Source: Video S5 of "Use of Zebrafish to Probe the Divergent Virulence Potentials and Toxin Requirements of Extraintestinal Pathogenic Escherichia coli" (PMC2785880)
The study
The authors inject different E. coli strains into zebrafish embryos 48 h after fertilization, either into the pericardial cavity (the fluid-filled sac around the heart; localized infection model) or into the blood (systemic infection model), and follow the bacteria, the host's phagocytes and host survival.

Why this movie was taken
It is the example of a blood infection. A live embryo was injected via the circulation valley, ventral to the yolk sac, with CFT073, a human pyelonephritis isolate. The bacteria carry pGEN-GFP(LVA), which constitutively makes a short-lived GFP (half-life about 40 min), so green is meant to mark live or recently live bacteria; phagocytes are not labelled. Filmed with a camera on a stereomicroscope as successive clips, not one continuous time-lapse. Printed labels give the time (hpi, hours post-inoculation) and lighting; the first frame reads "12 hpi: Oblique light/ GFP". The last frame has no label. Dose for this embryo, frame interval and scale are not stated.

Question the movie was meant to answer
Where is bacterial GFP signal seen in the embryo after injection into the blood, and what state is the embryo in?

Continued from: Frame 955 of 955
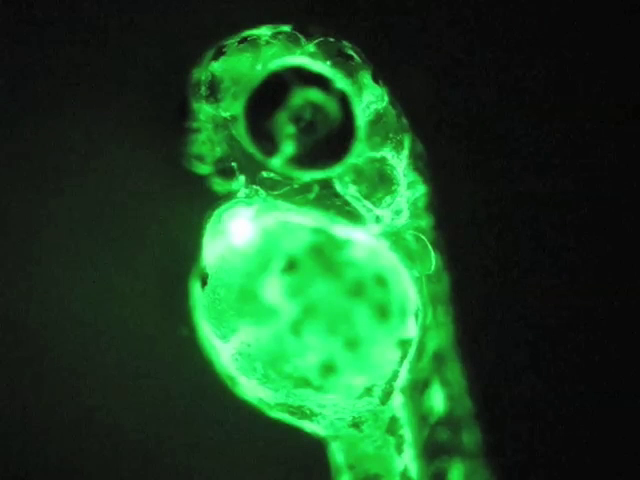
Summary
CFT073 placed in a zebrafish embryo's blood rides the circulation, while innate phagocytes, unlabelled here, are the main defence. At 12 hpi (frames 123–739) the heart beats regularly, once every 15 to 16 frames, in oblique light and in GFP. Bacterial GFP fills a two-lobed pool at the heart whose lobes brighten in opposite phase, so bacteria-laden blood is being pumped from chamber to chamber. A band continues along the yolk's circulation valley, with fine grain drifting toward it across the yolk, and ends in stationary points and clumps. In the tail, GFP-mottled blood runs toward the tip in the caudal artery, pulsing with the heartbeat, and back in the vein, past a few fixed bright points.

By 18–24 hpi (frames 773–955) the body is intact, but no heartbeat is detectable in either light, and the blood where yolk meets heart lies still. In fluorescence, signal covers head, heart region and yolk, with vessel-like lines around ear and jaw. Bacteria therefore persisted and probably spread or multiplied while the circulation failed, but each clip is too short to show growth, killing or the moment of failure.

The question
Location at 12 hpi is fairly clear: GFP lies in the heart (225–329), the circulation valley and yolk (363–483) and the tail vessels (561–739), with a cluster behind the eye. The faint head-top patch lies on yellow pigment and may not be bacterial. Later signal is widespread in the head and around heart and yolk (863–955). It is far brighter than the head of a pericardially infected embryo in the same study, but saturation, autofluorescence and unknown exposure prevent precise placement or comparison of load, and the tail is not shown again. The last frame has no label, so its time rests on the label earlier in that clip.

The embryo's state changes between the two times. At 12 hpi it is alive, with a regular heartbeat and blood flowing out to the tail and back. At 18–24 hpi it is structurally intact but probably dead or dying, since its heart shows no detectable beat over two short clips (773–861 and 863–955). A very slow or very weak heart cannot be excluded, and final survival is not shown.

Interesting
1. Circulation works at 12 hpi (123–723) and is undetectable at 18–24 hpi (773–955), although the body looks much the same. Bacterial overgrowth in the blood, toxic or inflammatory injury to the heart, or blocked flow could explain this. I am fairly confident that pumping was lost or greatly weakened, and uncertain why. Continuous recording of heartbeat and bacterial load in the same embryos, with mock-injected controls, would show which fails first.

2. Bright points gather in the circulation valley and stay put while fine grain nearby streams past (363–483). Bacteria may be growing at the injection site or held in phagocytes. Their fixed position is clear, the cause uncertain. Embryos with labelled macrophages and neutrophils, imaged confocally for hours, plus a different injection site, would separate these.

3. Three compact points in the tail, one outside the main vessels toward the back, stay fixed beside flowing blood and outlast the vessel signal through the fade (561–739). They could be microcolonies, phagocytosed bacteria or, for the outlying point, bacteria that left the blood. I am moderately sure they are dense and lodged, unsure of their compartment. A vessel reporter with labelled phagocytes would test this.

